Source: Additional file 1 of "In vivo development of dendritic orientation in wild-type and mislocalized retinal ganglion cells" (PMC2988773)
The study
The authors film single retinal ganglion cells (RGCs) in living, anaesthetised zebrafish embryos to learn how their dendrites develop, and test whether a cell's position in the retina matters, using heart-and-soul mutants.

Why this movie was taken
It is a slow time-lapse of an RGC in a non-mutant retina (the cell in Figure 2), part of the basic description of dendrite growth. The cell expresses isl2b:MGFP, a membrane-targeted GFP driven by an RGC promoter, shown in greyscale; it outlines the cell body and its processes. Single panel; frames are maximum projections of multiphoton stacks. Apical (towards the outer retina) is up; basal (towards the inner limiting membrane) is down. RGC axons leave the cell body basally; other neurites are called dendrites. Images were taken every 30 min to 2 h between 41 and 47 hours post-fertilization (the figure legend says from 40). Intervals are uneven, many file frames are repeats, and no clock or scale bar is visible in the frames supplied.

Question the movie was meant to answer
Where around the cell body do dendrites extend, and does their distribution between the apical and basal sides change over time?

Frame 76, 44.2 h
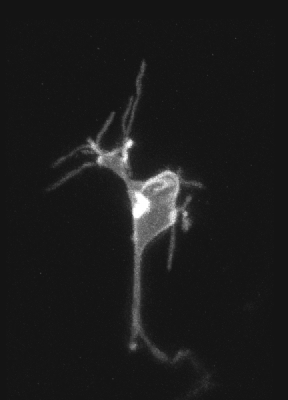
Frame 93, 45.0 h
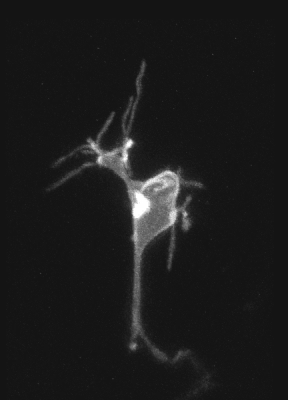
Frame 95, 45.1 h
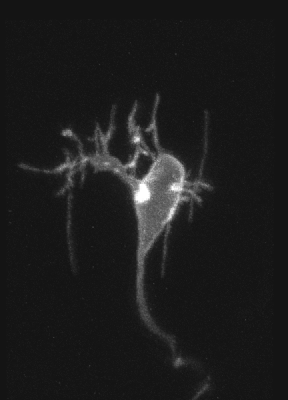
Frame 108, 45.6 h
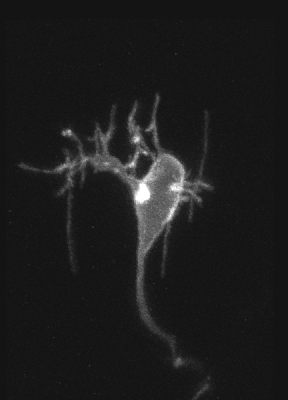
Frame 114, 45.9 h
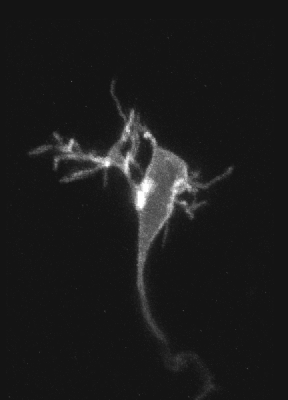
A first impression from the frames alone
The soma may round up into a basal cone formed beforehand instead of moving as a whole. Seen: from 44.2 to 46.3 h the soma runs into a long, broad basal taper. At 46.7 h the taper is gone and an oval soma occupies about that space, joined abruptly to a thin axon. The soma's lower edge is near the level where the cone had narrowed, while its top and widest part are more basal. Known: in migrating neurons a dilation of the leading process can precede movement of the nucleus. Inference: the cone may prepare for nuclear movement, so the apparent half-soma shift could be the nucleus and cytoplasm filling it. This is a more specific reading than the settling in the notes.

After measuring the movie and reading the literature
Nerve cell body rounds into its taper
In one filmed retinal nerve cell, a long basal taper vanished during a 2.5-hour unfilmed gap and the rounded cell body then lay about 2-3 micrometres lower, partly inside the old taper and partly outside it, but whether the taper prepared the move is untested.

What cannot be tested comes first. There is no nuclear label, no image inside the gap and no 3D stack, so neither nuclear movement nor a preparatory role for the taper can be shown. Everything rests on one event in one cell.

That event is real in the pixels. The movie contains eight images. Figure 2A dates the tapered and rounded cells at 4 h and 6.5 h, leaving 2.5 h unfilmed. Between them the soma's top descends 27 px, its lower edge 17 px and its centroid 23 px, under 3 um by a rough scale; the centroid shift is 22-24 px in all five threshold pairs that could be segmented. The axon's turn stays within 2 px, so image shift is not the reason. The neurite at the former taper widens from 17 to 38 px, while a bright spot of unknown identity keeps its level and ends at the apical pole.

Did the soma fill the taper? Partly. It covers 56-67% of the old taper, and 39-66% of its new basal area was inside the earlier outline, depending on threshold. This neither proves nor excludes the reader's idea. Some of the shift also undoes an earlier apical stretch: from the 3 h image the centroid moves only 9 px.

The one other wild-type time-lapse gives mixed evidence. Cell 2 loses an early taper, and over time points 8-13 its top descends while its lower edge barely changes. But its axon fork moves too, and against it the lower edge had already come about 50 px closer between time points 3 and 8 (fork read by eye). Its largest basal move follows a blunt-bottomed shape, with no cone visible, though that move again lies in a 2 h gap and ends in a blurred, blebbed cell. Tapered somata also persist in RGCs with biased arbors, so a taper does not by itself predict movement.

Tilt is a serious rival. A neighbour appears only in the last image, and rotating a different cell shifted its apparent lower edge by up to about 18 px, though its top by only 7.

The source paper displays the change in Figure 2A and counts dendrite tips; the passages and Figures 1-4 that I examined do not discuss soma shape. Basal translocation and fine positioning of these cells are known, as is dilation followed by nuclear entry in cortex. I judge ordinary late settling and rounding about 65% likely. What may be new is only its timing, after axon and dendrites, in one cell.

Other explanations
1. Preparatory basal cone filled by nucleokinesis (reader's reading): about 15%. For: a taper is present at three time points beforehand, the lower edge ends where it narrowed, and 56-67% of the taper becomes soma. Against: a third to three fifths of the new basal area is outside the old outline; no cone seen before cell 2's largest move (0 of 1, with a gap); nucleus unseen.

2. Tilt or rotation of cell or eye as the main cause: about 17%. For: the bright spot goes from flank to pole; a neighbour enters the left edge only at tp8; rotating another cell changes apparent soma width from 85 to as much as 169 px. Against: axon turn moves <2 px; in Additional file 3 the soma top varies about 7 px and its lower edge about 18 px, apart from one failed segmentation. That 18 px is as large as the 17 px lower-edge shift here, so tilt could account for the lower edge, though less easily for the 27 px top shift. Those rotations are about one axis in a different cell.

3. Stress or photodamage rounding: about 3%. For: bright swollen axon segment and haze at tp8. Against: the authors still count about 13 apical tips at 6.5 h.

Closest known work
Nearest opened: PMC5767219, a review citing Icha et al. 2016. Zebrafish RGCs make fast basal somal translocation, then slower fine positioning as the apical attachment is lost; this usually ends when axons start to grow. Same: small late soma repositioning. Left as new: one cell doing so after axon and dendrites exist, with a taper lost. The primary paper was not available (tried as PMC5084648), so I cannot say it lacks this.

PMC1636330 (opened): RGC nuclei translocate along a basal process with the centrosome trailing apically; earlier stage.

PMC4823885 (opened): cilia move around the RGC soma and end at the base of the dendritic protrusion; resembles the bright spot, which is unidentified here.

PMC5532600 (opened): cortical neurons form a dilation that the elongated nucleus then replaces; the reader's model, different tissue.

PMC3087191 (opened): laminin beads can tug RGC somata in vitro.

PMC4529032 (abstract only): migration phases of retinal inhibitory neurons.

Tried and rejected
- My first version said 62% of new basal area lay outside the taper and that this was insensitive to error. It was insensitive to +/-6 px shifts but not to threshold: inside fraction 39-66%. Withdrawn as a decisive test.
- I also said cell 2's lower edge stays put; relative to its axon fork it does not between tp3 and tp8. Narrowed.
- Area conservation dropped: tp8 area varies 2416-3228 px with threshold.
- A 10-12 px opening merged dendrites with the soma at tp6-8; 13 px used, outlines checked by eye. Threshold pairs that failed to segment: 45/90, 60/90, 70/70, 80/80.
- Volume of revolution not relied on. Cell 2 masks include apical dendrite bases at tp15-17, so only lower edges used there. Additional file 4 masks merge processes.
- Nucleus not locatable from membrane signal at tp5-7. Frame clock rejected for speed.

